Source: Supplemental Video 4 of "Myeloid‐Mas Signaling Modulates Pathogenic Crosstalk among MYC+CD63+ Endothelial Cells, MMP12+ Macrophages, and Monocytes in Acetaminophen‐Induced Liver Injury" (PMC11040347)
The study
The authors give mice an overdose of APAP and examine the liver microenvironment with sequencing, tissue staining and intravital imaging, testing what the receptor Mas does in myeloid cells.

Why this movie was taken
It is part of testing the role of glycolysis. Livers of living, anaesthetised LysMcre Mas1f/f mice (Mas1 deleted in myeloid cells) were imaged by DAOSLIMIT, a 3D light-field microscope, after APAP, with or without pre-treatment with the glycolysis inhibitor 3PO. Injected labels: WGA (blue, vessels), Ly6C (red, monocytes), Ly6G (green, neutrophils). The movie opens with one 3D volume (APAP alone) and ends with three side by side: APAP alone, then two labelled APAP + 3PO. Graphs at left plot Ly6C and Ly6G cell numbers over time. The clock runs from 24:00:00 to 24:30:00 (h:min:s), apparently time after APAP; whether it restarts for each volume is unsure. Play speed ×320; scale bar 50 µm.

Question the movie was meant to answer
How do the number and behaviour of monocytes and neutrophils in the liver compare with and without 3PO?

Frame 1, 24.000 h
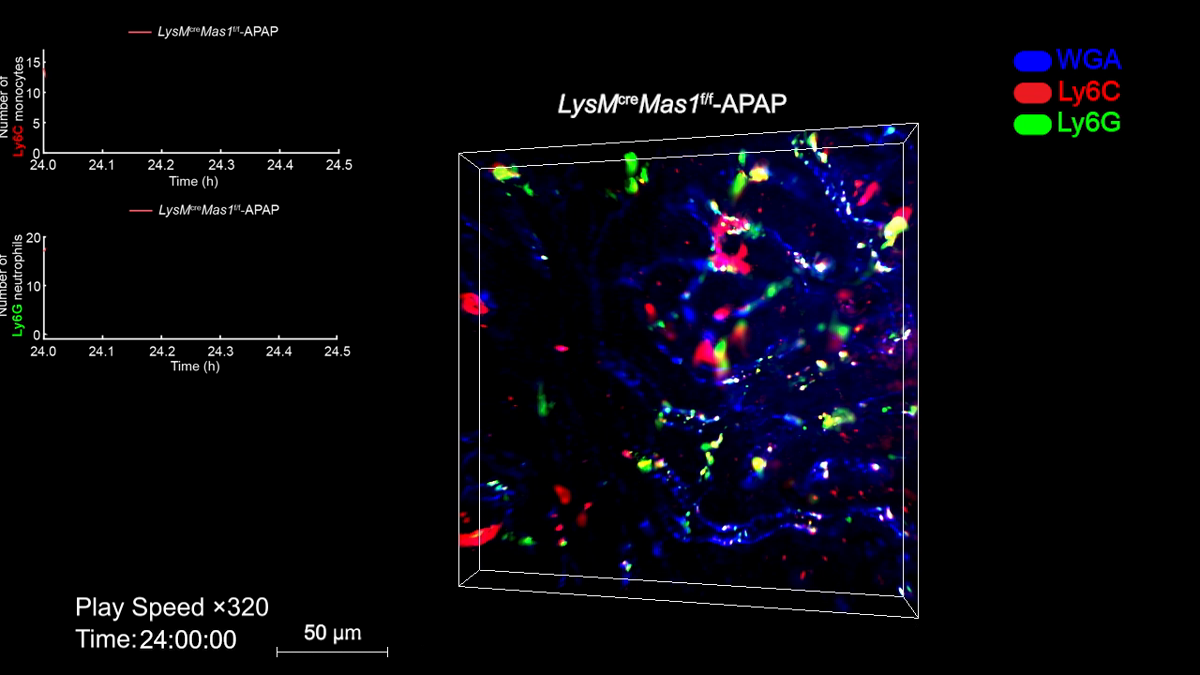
The system is the injured liver's blood-vessel network and the myeloid cells recruited to it. Blood normally percolates through sinusoids between hepatocyte plates; here WGA binds sugars on the vessel lining, while the hepatocytes stay unlabelled and dark. From other work, APAP overdose produces the reactive metabolite NAPQI, which depletes glutathione and kills mainly pericentral hepatocytes; their debris and chemokines then draw in neutrophils and Ly6C-high monocytes. LysMcre removes Mas from neutrophils as well as monocytes and macrophages. 3PO, usually used to restrain PFKFB3-driven glycolysis, will test whether these cells' accumulation or behaviour depends on that pathway, though a systemic drug could also act on endothelium or hepatocytes.

At 24 h without 3PO, the tissue is already inflamed: Ly6G and Ly6C cells are scattered through the volume, many beside WGA-lined vessels. Some Ly6G cells are stretched along a vessel, as if crawling or squeezed by it, and a large, branched Ly6C structure curves around a dark space, probably several clustered monocytes. Cells carrying both markers are probably neutrophils, which also express some Ly6C, so the two counts may overlap. Small multi-label dots along vessels may be cell fragments or captured antibody. Movement cannot be judged yet.

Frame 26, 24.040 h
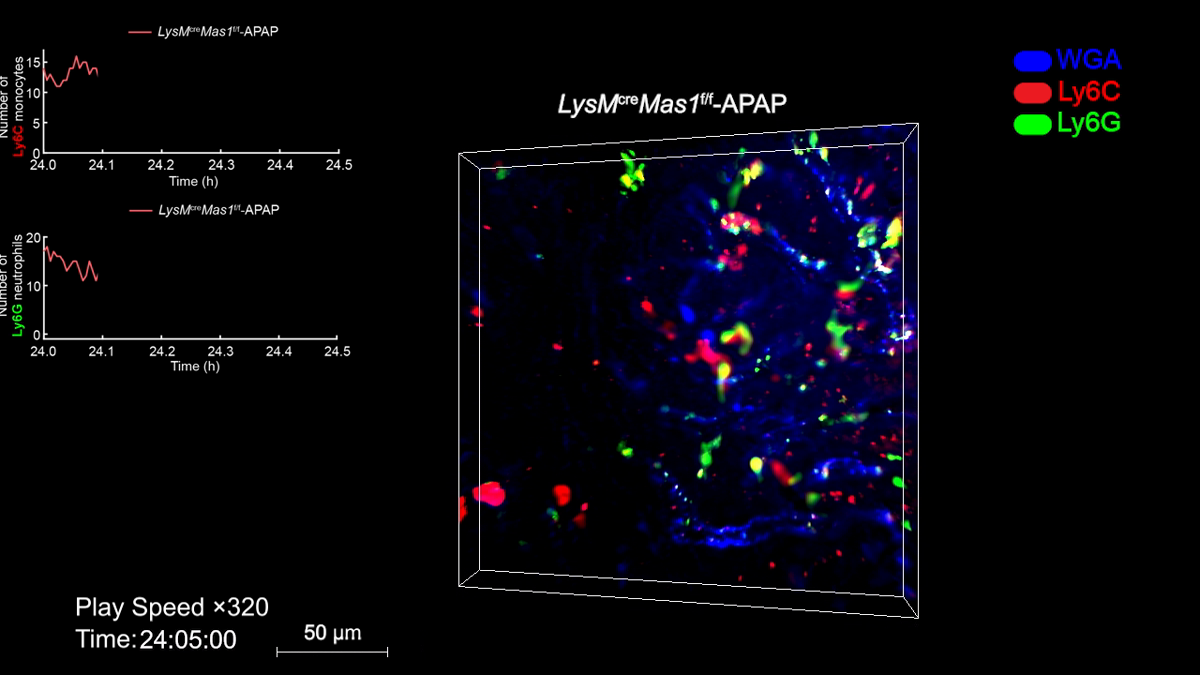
Myeloid cells are now actively patrolling or relocating through the injured tissue, while others stay lodged. Over five minutes by the movie's clock, a Ly6C cell that entered stretched out from the volume's edge pushed inward, drew in its body, rounded up about 19 µm away near 24:04, and by 24:05 was lengthening back toward the edge: amoeboid crawling, probably driven by actin protrusion and rear contraction. The Ly6C structure around the dark space became two pieces as its connecting arm dimmed, which would suit a cluster of monocytes, but part of that dimming came with a change in imaged depth. Near the centre, Ly6G cells regrouped beside a Ly6C cell that stayed put, the upper one bending into a hook; contact alone does not show signalling. A round double-positive cell barely moved, so it is probably adherent.

The Ly6G count fell from about 18 to 11-14, while Ly6C fluctuated between 11 and 16. The Ly6G cell stretched along a vessel faded in place over about two minutes rather than leaving suddenly, as vessel dots and WGA also dimmed while a Ly6C cell elsewhere brightened from almost nothing. Opposite changes of this kind point to a shift toward deeper tissue rather than bleaching, so part of the Ly6G fall is probably sampling.

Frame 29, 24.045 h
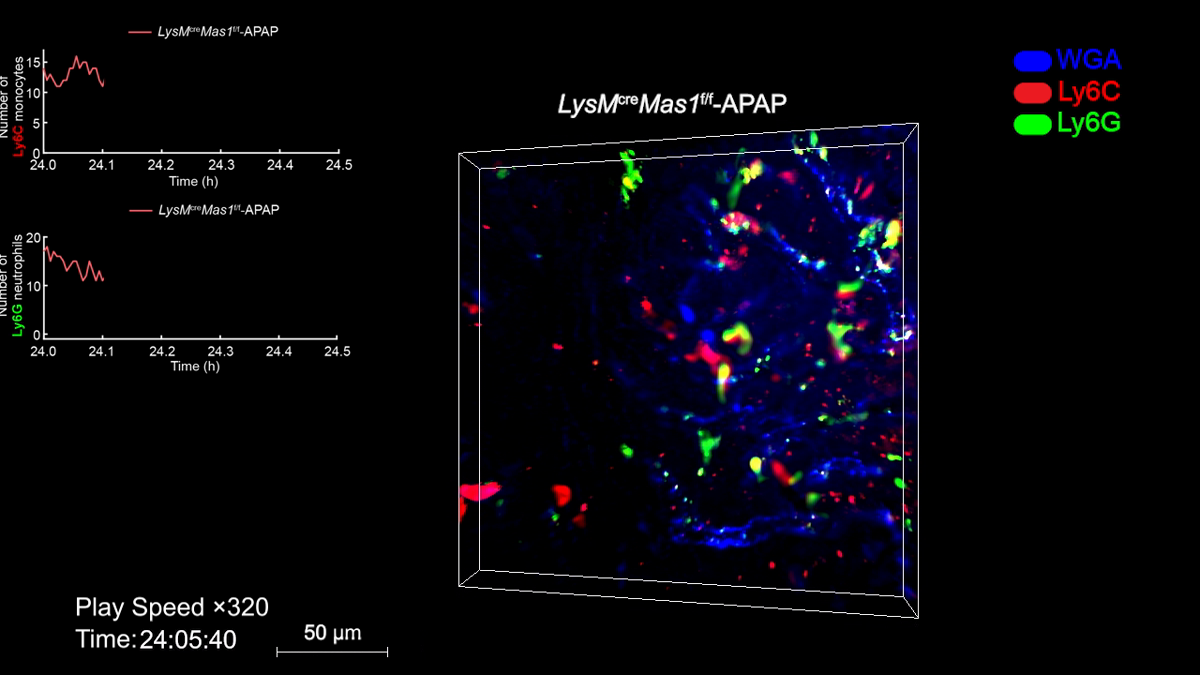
Myeloid cells keep remodelling their shape faster than they relocate. Over these 40 s, the Ly6C cell at the volume's edge, the same one that rounded up after crawling, flattens and stretches to about 18 µm, reaching back toward the edge it came from and a Ly6C neighbour there. Re-extension so soon after rounding fits repeated cycles of protrusion and contraction, though squeezing along a sinusoid is also possible. A Ly6G cell below the centre shifts from an irregular, lobed shape to a more triangular one, so it is probing in place. The central Ly6C-Ly6G group and the round double-positive cell hold position, which suggests stable adhesion or trapping.

For a single time point, WGA, vessel dots and several Ly6G and Ly6C cells brighten while a deeper Ly6C cell dims, and then all reverse. Bleaching or labelling cannot do both, so the imaged depth shifted briefly, perhaps with breathing. Ly6C slips from about 14 to 11-12 and Ly6G stays near 11-13, so the counts show no clear departure or recruitment over this interval.

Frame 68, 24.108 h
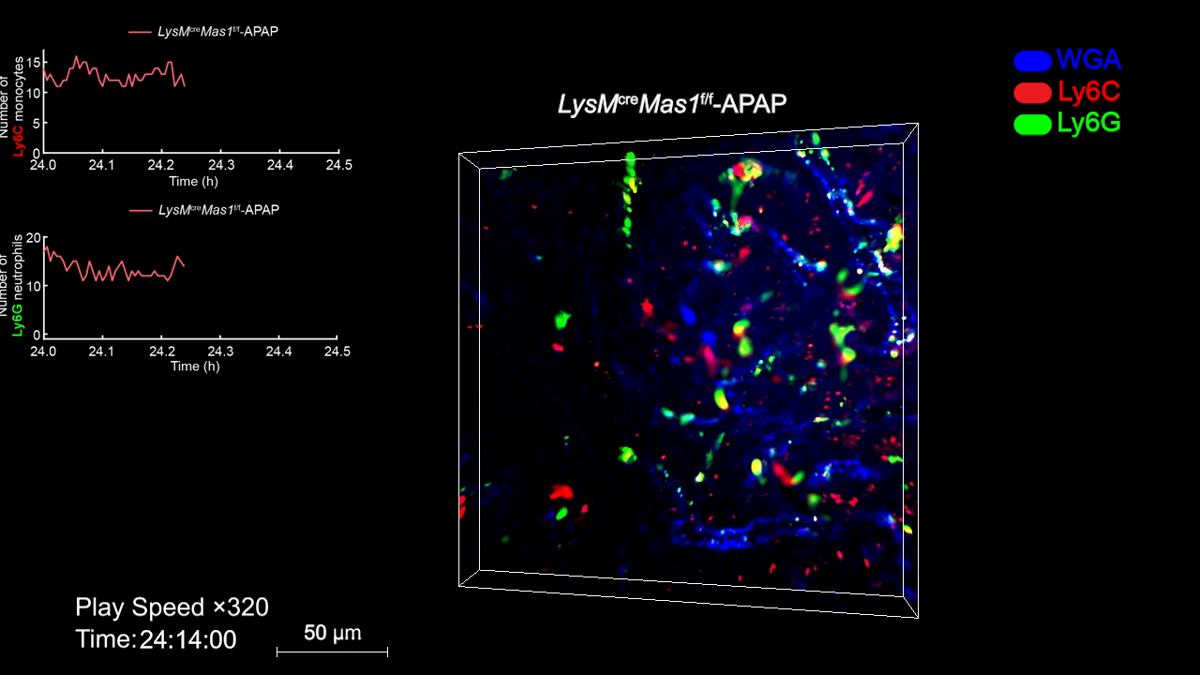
The myeloid population is turning over as individual cells crawl, enter and leave, while total numbers stay roughly level. The triangular Ly6G cell, earlier probing in place, now migrates: within about three minutes it moves roughly 15-20 µm and stretches along a WGA-lined vessel, then largely stops, probably held by adhesion or a narrow lumen. Small Ly6G pieces lie near its former position, perhaps shed membrane or a second thin cell.

The Ly6C cell at the volume's edge slips out of view, so its loss reflects exit rather than death. Another Ly6G cell emerges gradually over two to three minutes, which suits crawling in from another depth better than sudden arrival in flow. Near the top, a Ly6G clump lengthens into a beaded string, either a squeezed, fragmenting neutrophil or several in file.

The central group's adhesion now looks temporary: its lower Ly6G cell moves away from the Ly6C cell, and the hooked one straightens. Ly6G ends near 14 and Ly6C near 11, both within earlier fluctuations.

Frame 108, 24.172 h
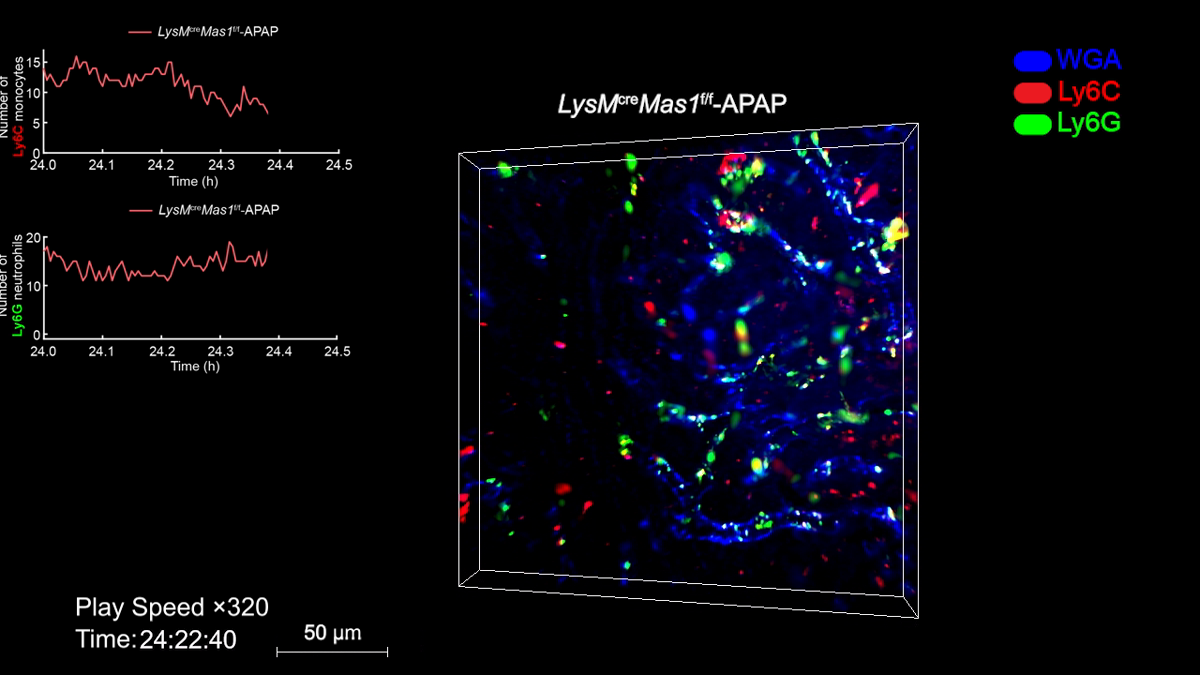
The two myeloid counts now diverge, but a slow change in sampled depth probably contributes to both trends: Ly6C falls from 11-13 to about 7, with one brief rebound to 11, while Ly6G swings between about 13 and 19 and ends near 15. Over these nearly nine minutes, Ly6G-bearing dots multiply along the central WGA-lined vessels while deeper Ly6C and Ly6G cells dim almost to nothing, the same pairing as in the earlier one-step depth shift. Shallower sampling would expose vessel-bound Ly6G signal and hide deep Ly6C cells, so the divergence is weak evidence of recruitment or loss.

Individual cells remain active. The central Ly6C cell that had stayed put while Ly6G cells regrouped around it fades steadily to a trace, so it has moved out of view, died or lost label; the Ly6G cells left there align into a short column. Near the top, Ly6C and Ly6G cells that overlapped separate into neighbours, supporting a mixed cluster. A Ly6G cell reappears as a rod in the vessel segment where a stretched one faded in the first minutes, either a crawling cell or the same segment sampled again. The round double-positive cell stays lodged. An isolated Ly6G cell becomes ragged and shrinks over several minutes to almost nothing; gradual exit from view or fragmentation would fit, and death is not shown. The beaded Ly6G string also shortens.

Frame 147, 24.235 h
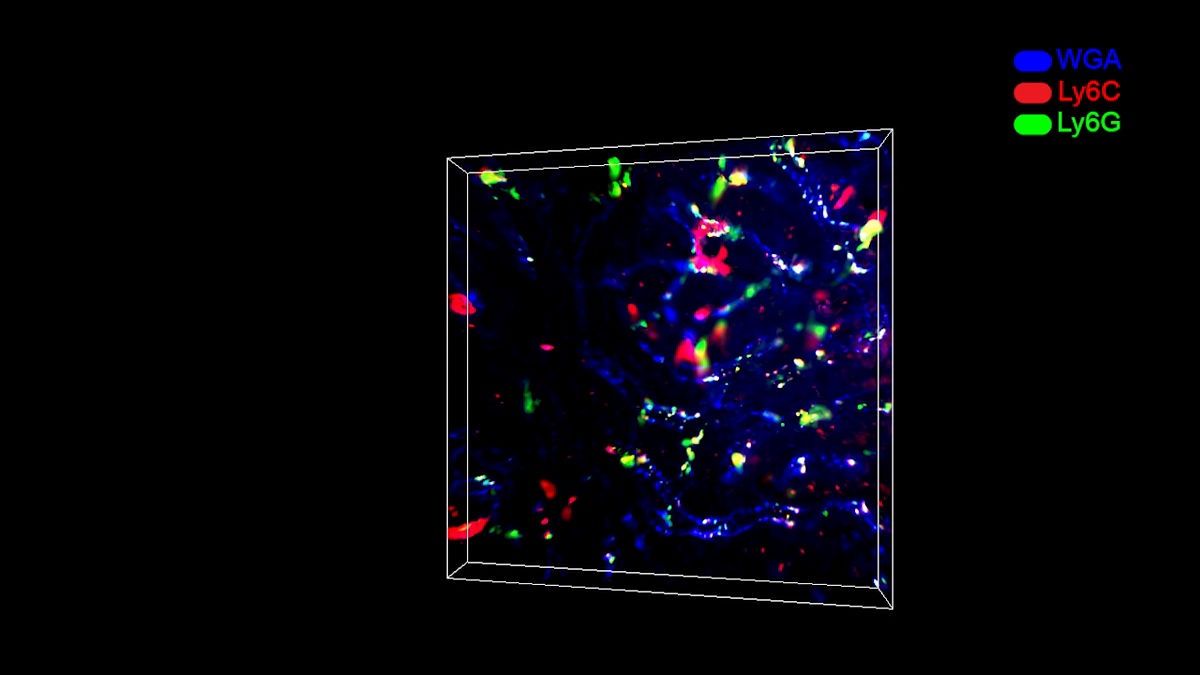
The APAP-only liver keeps receiving and losing myeloid cells, and its Ly6C count reverses: it drops to about 5 near 24:24, recovers to 11 by 24:29 and ends at 9. Ly6G swings between about 10 and 18 and ends at 15. The recovery coincides with deeper cells brightening and vessel dots dimming again, so returning depth probably explains part of both changes.

Some of the recovery is real traffic. In a quiet region low in the volume, two Ly6C cells appear between about 24:25 and 24:26; delivery by flow followed by arrest would fit, as would emergence from another depth. One breaks up from view within about four minutes. The other appears at the end of a WGA-lined vessel and moves about 13 µm onto a pair of Ly6G-bearing bodies that were already there, until its Ly6C outline surrounds several Ly6G spots. A monocyte is therefore probably engaging a neutrophil or its fragments; uptake is possible, but overlap in depth would look the same. In other APAP work, Ly6C-high monocytes and neutrophils share necrotic areas and monocytes promote neutrophil activation and apoptosis (PMC5451509). Right of the central group, a Ly6G cell bends into a crescent, probably crawling, while the central column and the round double-positive cell stay lodged.

The branched Ly6C structure's abrupt return, with the graphs gone, is almost certainly a reset to the opening volume, not new clustering. No 3PO effect can be judged yet.

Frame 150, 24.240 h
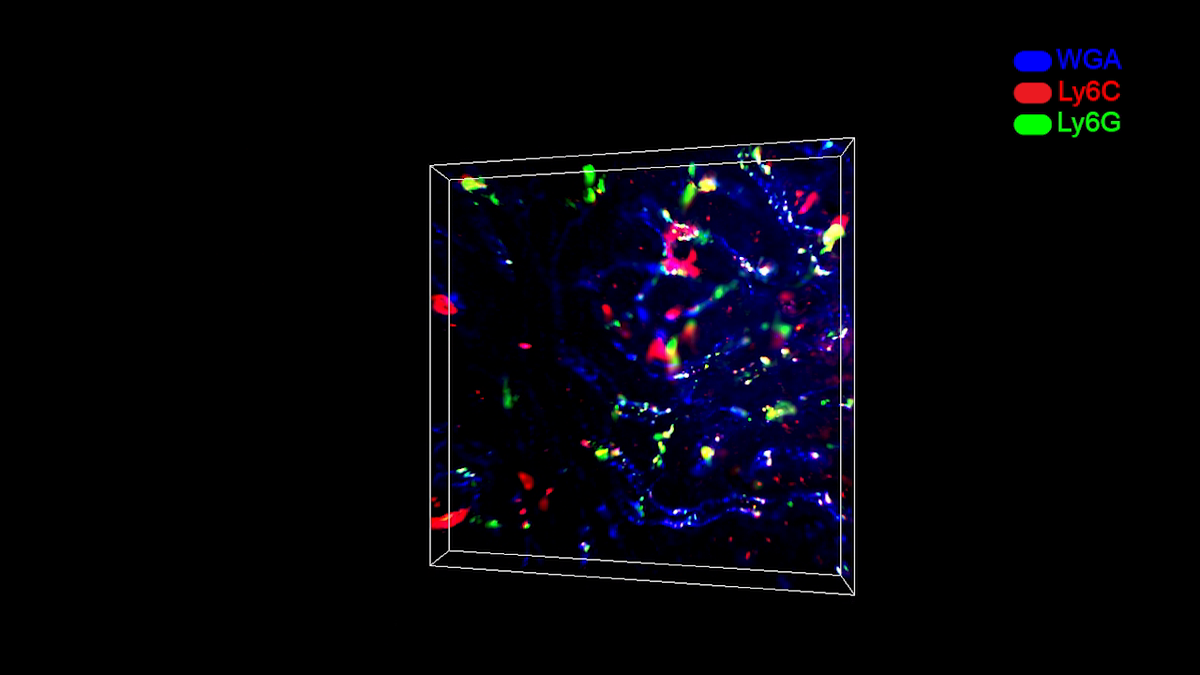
The myeloid cells and vessels do not visibly change here. Every Ly6C and Ly6G cell keeps its shape and neighbours while the whole volume shrinks and slides aside. Even the Ly6G cell stretched along its WGA-lined vessel and the branched Ly6C structure around the dark space, both of which changed within the first minutes of the recording, are unaltered. This supports a return to the opening APAP-only state, so the stillness is a paused display rather than arrested crawling, and the elapsed label time is probably not time in the liver.

The APAP-only volume is probably being moved to make room for the 3PO volumes, and it provides their baseline: clustered Ly6C cells, many vessel-associated Ly6G cells, and counts that swung widely within minutes. If glycolysis fuels recruitment or crawling, 3PO should lower cell numbers or motility beyond those swings; a difference at one instant would be weak evidence.

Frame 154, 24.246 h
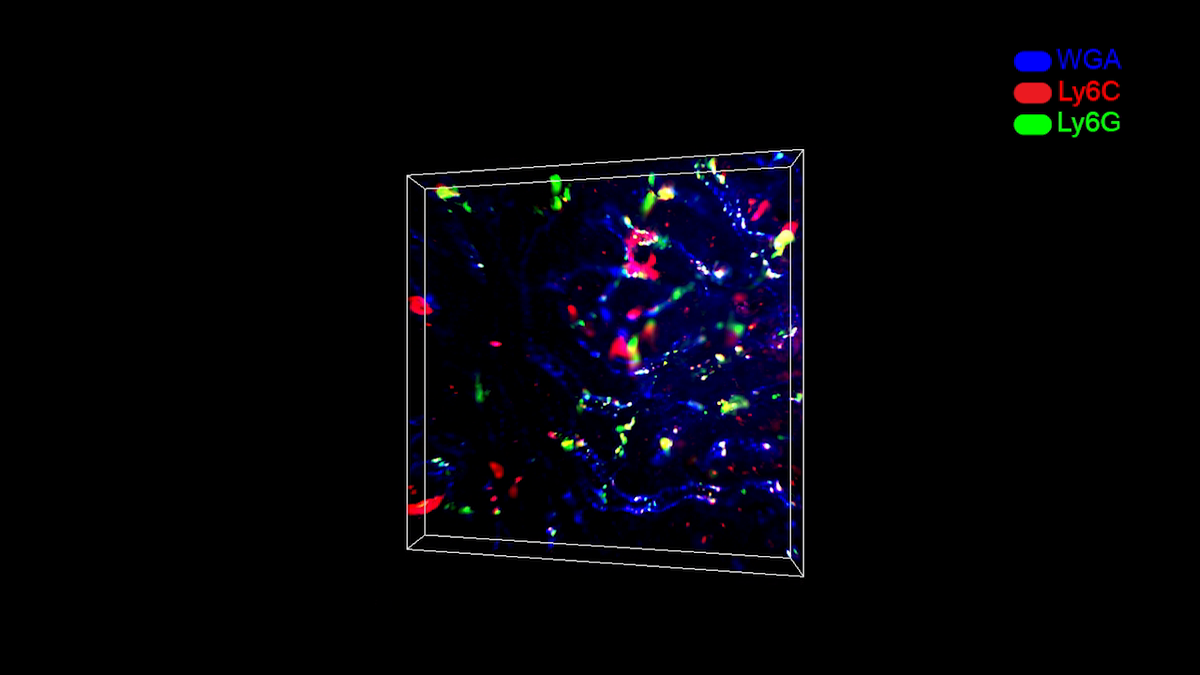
The injured liver shows no new cell behaviour here. Every Ly6C and Ly6G cell keeps its shape and neighbours, including the central Ly6C-Ly6G group, as the same APAP-only moment continues to shrink and shift, so this is still a held display and says nothing about motility or 3PO.

The held view does show that the myeloid cells are unevenly distributed. Most Ly6G cells and multi-label dots lie where WGA outlines vessels clearly, whereas the side with faint WGA holds only a few scattered cells, several of them Ly6C-bearing. Because injected WGA and circulating leukocytes both arrive by blood, better-perfused sinusoids could explain both patterns. In other APAP studies, damaged sinusoids around central veins become congested or collapse, so the faint region might be poorly perfused, but uneven imaging depth would look similar. Such patchiness means that the choice of field could itself shift cell counts when the 3PO volumes are compared.

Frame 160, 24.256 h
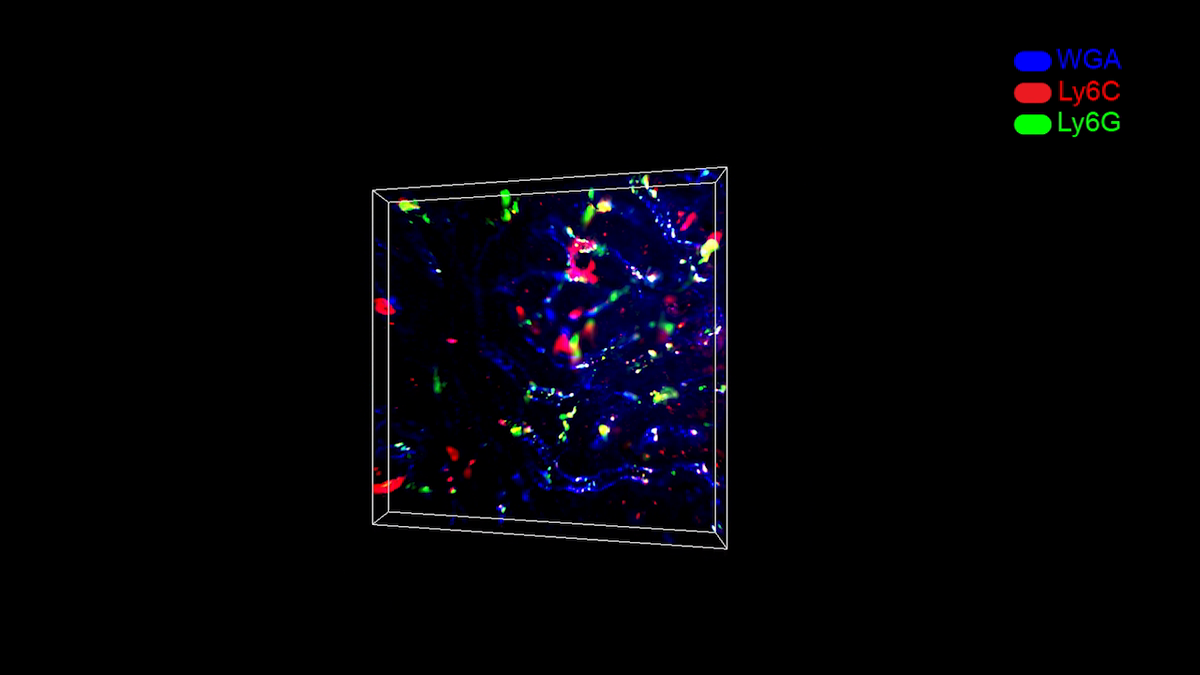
The injured liver again shows no change: every Ly6C and Ly6G cell keeps its shape and neighbours while the APAP-only volume goes on shrinking and sliding aside. The tissue is still held at one moment, so this interval adds nothing about crawling, recruitment or 3PO.

The held view does refine one structure. The branched Ly6C cluster around the dark space carries WGA signal along much of its length and multi-label dots at its ends, where it meets WGA-lined vessels. Its cells are therefore probably pressed against the vessel wall, inside or just outside a sinusoid, rather than deep among hepatocytes. WGA can also bind leukocyte surfaces, and overlap in depth could mimic contact, so this does not prove adhesion. Some mouse endothelium expresses Ly6C too; the cluster's earlier change of form favours mobile monocytes, though part of that change came with a depth shift.

